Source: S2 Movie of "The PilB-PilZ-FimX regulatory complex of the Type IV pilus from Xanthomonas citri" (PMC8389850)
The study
The authors use structures, binding assays and microscopy to study PilB, the ATPase that powers pilus extension, and two cytosolic proteins, PilZ and FimX. Type IV pili are surface filaments that bacteria can extend and retract, and twitching motility across surfaces depends on them. To locate pilus proteins in cells, the authors replaced the chromosomal genes with fluorescent fusions.

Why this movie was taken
It is one of four matching movies, one per fusion strain, made as a check on the tagged strains. Here the strain makes PilZ with msfGFP at its N-terminus (label Xac_msfGFP-PilZ). The images are transmitted light (caption: bright field; methods: phase contrast), so the GFP is not shown. Cells were spotted on a thin slab of KB-agar (1%) with 2 mM CaCl2 and grown 4 to 6 h before imaging. Single panel; printed clock (hh:mm) from 00:00 to 16:30, 100 frames, so about 10 min apart. Scale bar 10 µm.

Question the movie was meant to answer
How do cells carrying the PilZ fusion behave on a surface over time, and is their twitching motility affected by the tag?

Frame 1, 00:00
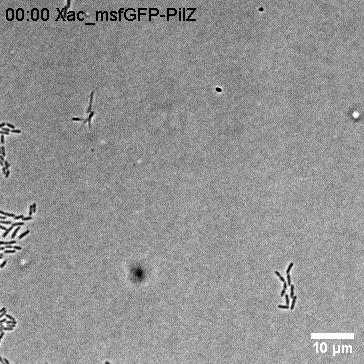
Xanthomonas citri, the rod-shaped citrus canker pathogen, is at an early stage of surface growth here, as small, one-cell-thick families between which most of the agar is still bare. It can crawl by twitching: the ATPase PilB powers assembly of pilin subunits into a Type IV pilus, the tip sticks to the surface or to a neighbour, and retraction, normally driven by PilT, pulls the cell along. From other work, PilZ binds PilB and also FimX, a c-di-GMP receptor, linking this second messenger to pilus extension; without PilZ, pili and twitching are lost. The test is whether PilZ still does this job with msfGFP on its N-terminus. The GFP is not shown, so cell movement is the readout.

An isolated group of about eight rods, each roughly 2–3 µm long, is probably the progeny of one or a few founders after the 4–6 h of growth. Its cells lie end to end or at angles, and larger groups beyond the left of the field send in loose, finger-like files with gaps between cells. Such open packing would fit twitching, since non-motile daughters usually stay in compact patches, but division and pushing could also contribute, and a single frame cannot show movement.

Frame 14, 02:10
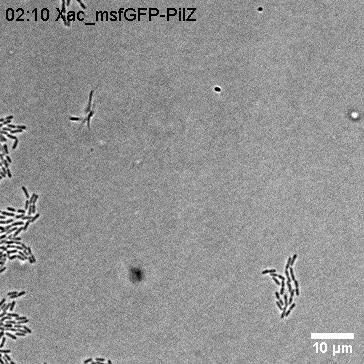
The bacteria are growing and dividing, and their files are spreading slowly outward. The isolated family has gone from about nine rods to nearly twenty in 2 h 10 min, close to one doubling, so the strain grows well on the agar. It now spans about 15 µm instead of 11, still as branching files, with one pair of cells angled out to the side.

The left-hand groups advance unevenly, by only about 1–4 µm at their tips. Within them, cells slide and realign: early on, an oblique rod at the middle group's edge drew in beside its neighbours and the gap to the lower file closed, while later a cell splayed away from the tip of the upper file.

Elongating cells pushing on neighbours could account for most of this. Pilus retraction pulling cell against cell would fit the reshuffling and open files, but no cell has crawled off alone, so twitching is not yet proven.

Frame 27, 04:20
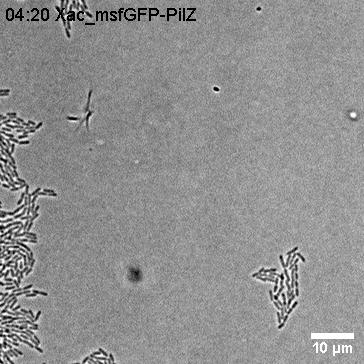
The colonies keep growing as open, one-cell-thick networks, neighbouring families are joining up, and one bacterium has made a short trip on its own. The isolated family has nearly doubled to roughly 35 rods and now spans about 20 µm. Its members stay together, and a side branch and a bent tip have extended from it.

At the left, the rod that had splayed from the middle group met the upper group by 03:00, forming a thin bridge around bare agar. One cell then left the file beside that bridge: still alongside it at 03:00, it lay free in the bare bay at 03:10 and had gone from there by 03:20, presumably back among its neighbours. From 02:40, cells at the adjoining tip turned sharply outward, and then advanced only slowly. The lower edge of the middle group curled into a loop whose gaps filled with cells, and it touched the group below by about 04:00.

Leading tips gained about 3–5 µm in 2 h 10 min. Growing files buckling under their own pressure could produce the curling and this slow advance. Growth cannot carry a detached rod out and back within 20 min, so pilus retraction is a plausible engine, as it is for the abrupt turning and the bridge. One brief excursion with no visible pili is only a first hint that PilZ works here.

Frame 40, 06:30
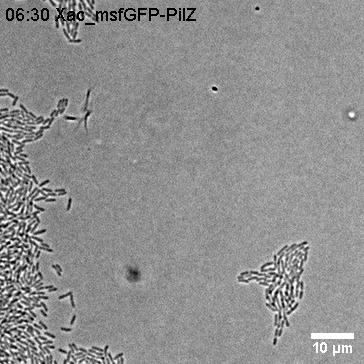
Single bacteria are now leaving the colony front in numbers, which strengthens the evidence for twitching. Between 05:30 and 05:50, lone rods appeared on bare agar a few micrometres ahead of the left-hand edge, and by 06:30 several singles and small pairs lay there. One rod, apparently the same cell throughout, turned and shifted about 4 µm in 40 min with no neighbour touching it, so growth pressure cannot have pushed it. Pilus extension and retraction is the likely engine, which would mean msfGFP-PilZ still supports PilB at least in part. Drift in a liquid film is less likely, since the cells reorient individually, but comparison with a strain lacking PilZ would settle it.

Behind them, the left-hand families fused into one dense front, while the upper group sent a narrow file about 6 µm outward. The isolated family grew by a further 60–70% and filled in its bent tip, spanning about 25 µm, yet shed no cells. Its growth is somewhat slower than at the start. Perhaps crowding or local wetness promotes departure.

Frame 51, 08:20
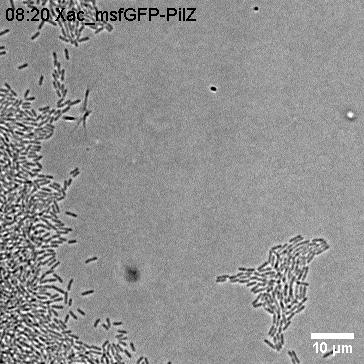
Twitching now looks like a sustained group behaviour rather than a few escapes. Ahead of the left-hand front, three or four rods shifted about 4 µm outward between 07:10 and 07:20 while drawing together into a side-by-side raft. The raft had loosened by 08:00 and split into separate rods by 08:20. Growth pressure cannot act across bare agar, and cells gathering and then parting argues against simple drift. Pili binding neighbours or agar and then retracting would explain it, so the msfGFP tag probably leaves PilZ able to support PilB. Movement is intermittent: one lone rod stayed nearly still from 08:00 to 08:20.

The dense front advanced a few micrometres, fed by growth. The upper file extended about 10 µm toward the top colony, with scattered singles crossing the gap between them.

The isolated family kept growing, its side arm lengthening about 5 µm, yet remained cohesive. Rods near its lower tip probably came from below the field, since cells appeared at that edge first.

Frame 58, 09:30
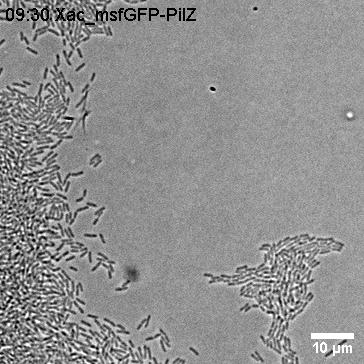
The colony front is loosening into a twitching fringe: more *Xanthomonas* rods now leave the dense edge, and they keep swapping partners on bare agar. The leading cells beside the lower front were slow at first, with two lone rods shifting only about 0.5–2 µm between 08:20 and 08:40. By 09:10 a short end-to-end chain lay ahead of the front. At 09:20 side-by-side pairs occupied nearly the same area, and by 09:30 these had changed grouping again.

The outermost cells there gained about 7–8 µm, against roughly 2–4 µm for the packed front. Growth probably keeps supplying cells, while pilus retraction against neighbours or agar spreads them. This strengthens the case that msfGFP-PilZ supports PilB, though normal speed cannot be judged without the parent strain.

The upper file thickened and loose rods now nearly bridge the gap to the top colony. The isolated family is no longer alone: by 08:40 rods that had come up from below the field met its lower tip, and by 09:30 the two form one continuous file. Meeting them did not break the family up. It extended two tips about 3–4 µm, still as cohesive files, so contact by itself does not start dispersal, and local crowding or wetness may matter more.

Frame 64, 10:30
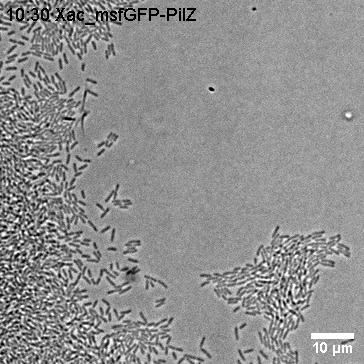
The twitching fringe is now wider and more active, as groups of *Xanthomonas* cells move out, join up and scatter within tens of minutes. Beside the lower front, rods formed an end-to-end chain about 11 µm long by 09:50, yet bare agar had replaced most of it by 10:00. Growth cannot withdraw a file, so pilus retraction between neighbours probably reeled these cells back or scattered them. Farther up, two rods near 10:00 became a compact raft by 10:20, which had loosened by 10:30, though division may have added members. A small pair higher on the front grew to a group of five or six while shifting about 5 µm.

The outermost cells gained roughly 4–9 µm, while loose rods filled the gap to the top colony. This adds support for a functional msfGFP-PilZ.

The isolated family widened by only 1–2 µm and packed tighter inside, so growth still dominates there. Rods appearing beside its lower end came up from the field's lower edge.

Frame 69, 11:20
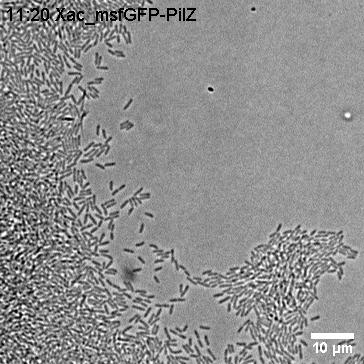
The twitching fringe has now reached the inner side of the isolated family and linked it to the main colony. At 10:50 one rod lay just off the family's inner tip, with two more end to end across the gap. By 11:10 a thin file reached out from that tip, and by 11:20 a chain of several rods, about 10 µm long, met a raft at the fringe. With the family's doubling time of about 2–3 h, cell elongation could not lay down such a file in 30 min, so cells must have moved into it. Pili pulling neighbour toward neighbour would explain the thin, end-to-end line, though which side supplied each rod is unclear.

Elsewhere, a compact trio set apart from the upper front by 11:00 stayed together and shifted only 1–2 µm in 20 min, so movement remains intermittent. More loose rods settled around the family's lower end, already joined to cells from below. Its outer tip gained about 2 µm and began to splay, with two rods bending away from it by 11:10, and a single rod lay detached beside its outer flank at 11:20, of uncertain origin. This further supports working msfGFP-PilZ. The family stayed cohesive for some two hours after its first contact with neighbours, so crowding or local wetness may matter more than touch for its loosening now.

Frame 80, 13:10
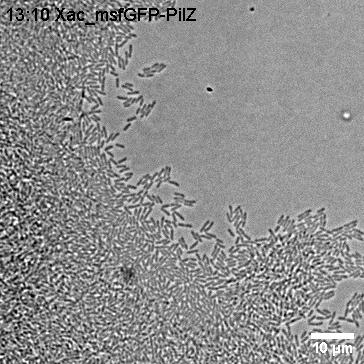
The twitching fringe has flooded the gap and fused the isolated family with the main colony. The chain seen at 11:20 was short-lived: its cells had regrouped by 11:30, and by 12:00 only scattered rods and small groups remained there. Meanwhile cells from the main front and from below filled the bare agar, making a broad junction by 12:20–12:30 and a closely packed, single-layer sheet by 13:10. A doubling time of 2–3 h could not fill so wide a gap in about an hour by local growth, so cells must have moved in; pilus retraction and growth pressure from behind probably both contributed.

The upper front still sheds cells. The compact trio moved only about 3 µm in an hour, then became part of a larger group, while a raft of about six rods pulled roughly 4 µm outward after 12:50. Movement therefore persists in intermittent steps, again favouring functional msfGFP-PilZ.

The family's far side is loosening too. Its outer tip opened into rafts around small patches of bare agar from 11:30, and single rods came and went along the outer flank: two lay there at 11:30, none at 11:40, and several more between 12:10 and 12:50. Some may have arrived from below, but one at 11:30 lay beside the family and well away from other cells, so the family itself probably now releases twitching cells. Its upper edge stayed packed and gained about 4 µm.

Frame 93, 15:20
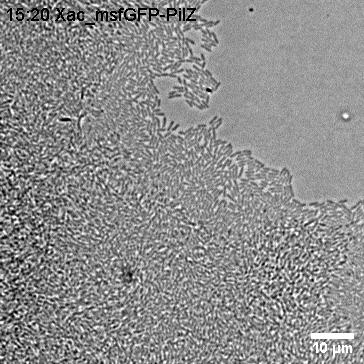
Twitching and growth are now carrying the front forward together, with loose rods opening new ground that a closely packed sheet then occupies. At 13:30–13:50 the upper front was a wide, open fringe of singles and rafts that kept regrouping. From 14:20 a single-layer sheet filled in behind it, and the corner between main colony and former isolated family advanced roughly 12–14 µm. The family's outer edge gained only about 2 µm where it was already packed, so expansion is far from uniform.

Cells still move independently: a raft of about four rods and a nearby pair, both detached at 14:40, had dispersed or regrouped within 10 min. Between 15:00 and 15:20 a lobe of *Xanthomonas* cells spread along the outer side of a bare bay, too fast for growth with a doubling time of hours alone. Pilus retraction probably gathered these rods while growth pressed from behind. Fewer lone rods remain, perhaps because the advancing sheet overtook them. This again favours functional msfGFP-PilZ.

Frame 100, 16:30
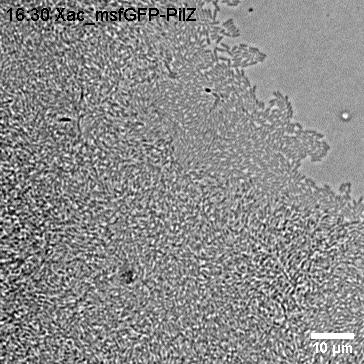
The colony is expanding by the same cycle, now at its fastest: *Xanthomonas* rods move over bare agar, then a packed sheet closes in behind them. By 15:30 loose rods had joined the lobe to the main edge across the bay, by 15:40 they were regrouped as thin files around a smaller gap, and by 16:00 a single-layer sheet covered it. The front beyond gained about 15 µm in 70 min, against about 4 µm at the former family's outer edge. Its rim, compact at 15:40, loosened by 16:00 and repacked into rafts and blunt projections, so pulling between cells probably alternates with growth pressure.

Behind the front, the coarse-textured region spreads into the smooth single layer, probably because cells are stacking into a second layer.

Overall, lone rods moving without contact and groups joining and parting indicate that msfGFP-PilZ still supports pilus-driven twitching. A subtle loss of speed would need the parent strain to exclude, and a strain lacking PilZ would confirm that pili drive this movement.

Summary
*Xanthomonas citri* colonises the agar by combining growth with twitching. Elongation and division supply cells and pressure; Type IV pili, extended by PilB and normally retracted by PilT, can pull cells across agar or toward one another. From other work, PilZ binds PilB and FimX and is needed for pilus formation; mutants lacking the *Pseudomonas* PilZ have almost no PilB and do not twitch, and the *X. citri* protein is thought to stabilise PilB likewise (PMC12533971).

From 00:00 to about 04:20, small open families doubled in about 2–2.5 h and spread slowly, mostly explicable by growth, although one rod briefly lay free of its file at 03:10. By 05:40–06:30, single rods and pairs lay ahead of the main front, one turning and moving without contact. From 07:10 to 11:20, a fringe of singles, chains and rafts repeatedly gathered and scattered. Rods from below met the isolated family by 08:40, and the fringe linked its inner side to the main colony by 11:20. By 13:10 these had fused. Through 16:30, loose cells and rafts led while a packed, single-layer sheet filled in behind. The front's fastest part advanced about 15 µm in the last 70 min, and older regions probably began stacking.

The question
The movie answers partly. Cells carrying msfGFP-PilZ grow steadily and spread actively: a lone rod moved about 4 µm without contact (05:50–06:30), a raft formed and split (07:10–08:20), a chain vanished within 10 min (09:50–10:00), and loose rods bridged bare agar (10:50–11:20). Growth alone cannot explain these events, so twitching is the likely cause and the tag probably leaves PilZ functional. The matching msfGFP-FimX and msfGFP-PilB movies show the same kind of fringe, with lone rods, rafts and a sheet behind, so PilZ-fusion cells do not stand out as non-motile; the movies start from groups of different size, so they cannot rank the strains. Whether motility is fully normal stays open: there is no untagged parent or PilZ-less strain here, pili and GFP are unseen, and 10-min frames hide fast movements. Matched tracking of those strains would settle it.

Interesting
1. Dispersal began locally. The main front shed cells by 05:40, while the isolated family stayed cohesive until about 11:10–11:30, some two hours after rods from below had met its lower tip. Contact alone therefore does not release cells; cell density, a diffusible signal or surface wetness could. In the msfGFP-PilB movie a small family likewise held together for about four hours, until neighbours closed in. The difference is clear, the cause uncertain, with two families observed. Test: vary founder density and agar moisture, and compare signalling mutants.

2. Detached cells moved intermittently and often as side-by-side rafts that later split. Pili binding neighbours could both gather and release cells, perhaps with pauses set by c-di-GMP through FimX. Regrouping is well supported; the mechanism is a guess. Test: label pili, image every few seconds, and compare retraction-deficient and FimX-less strains.

3. Behind the late front a smooth single layer formed first, and coarse texture later spread through it from older regions. Growth pressure may force cells into a second layer once outward escape is too slow. Moderately sure, since stacking is inferred from contrast. Test: confocal stacks of labelled cells, with and without pili.

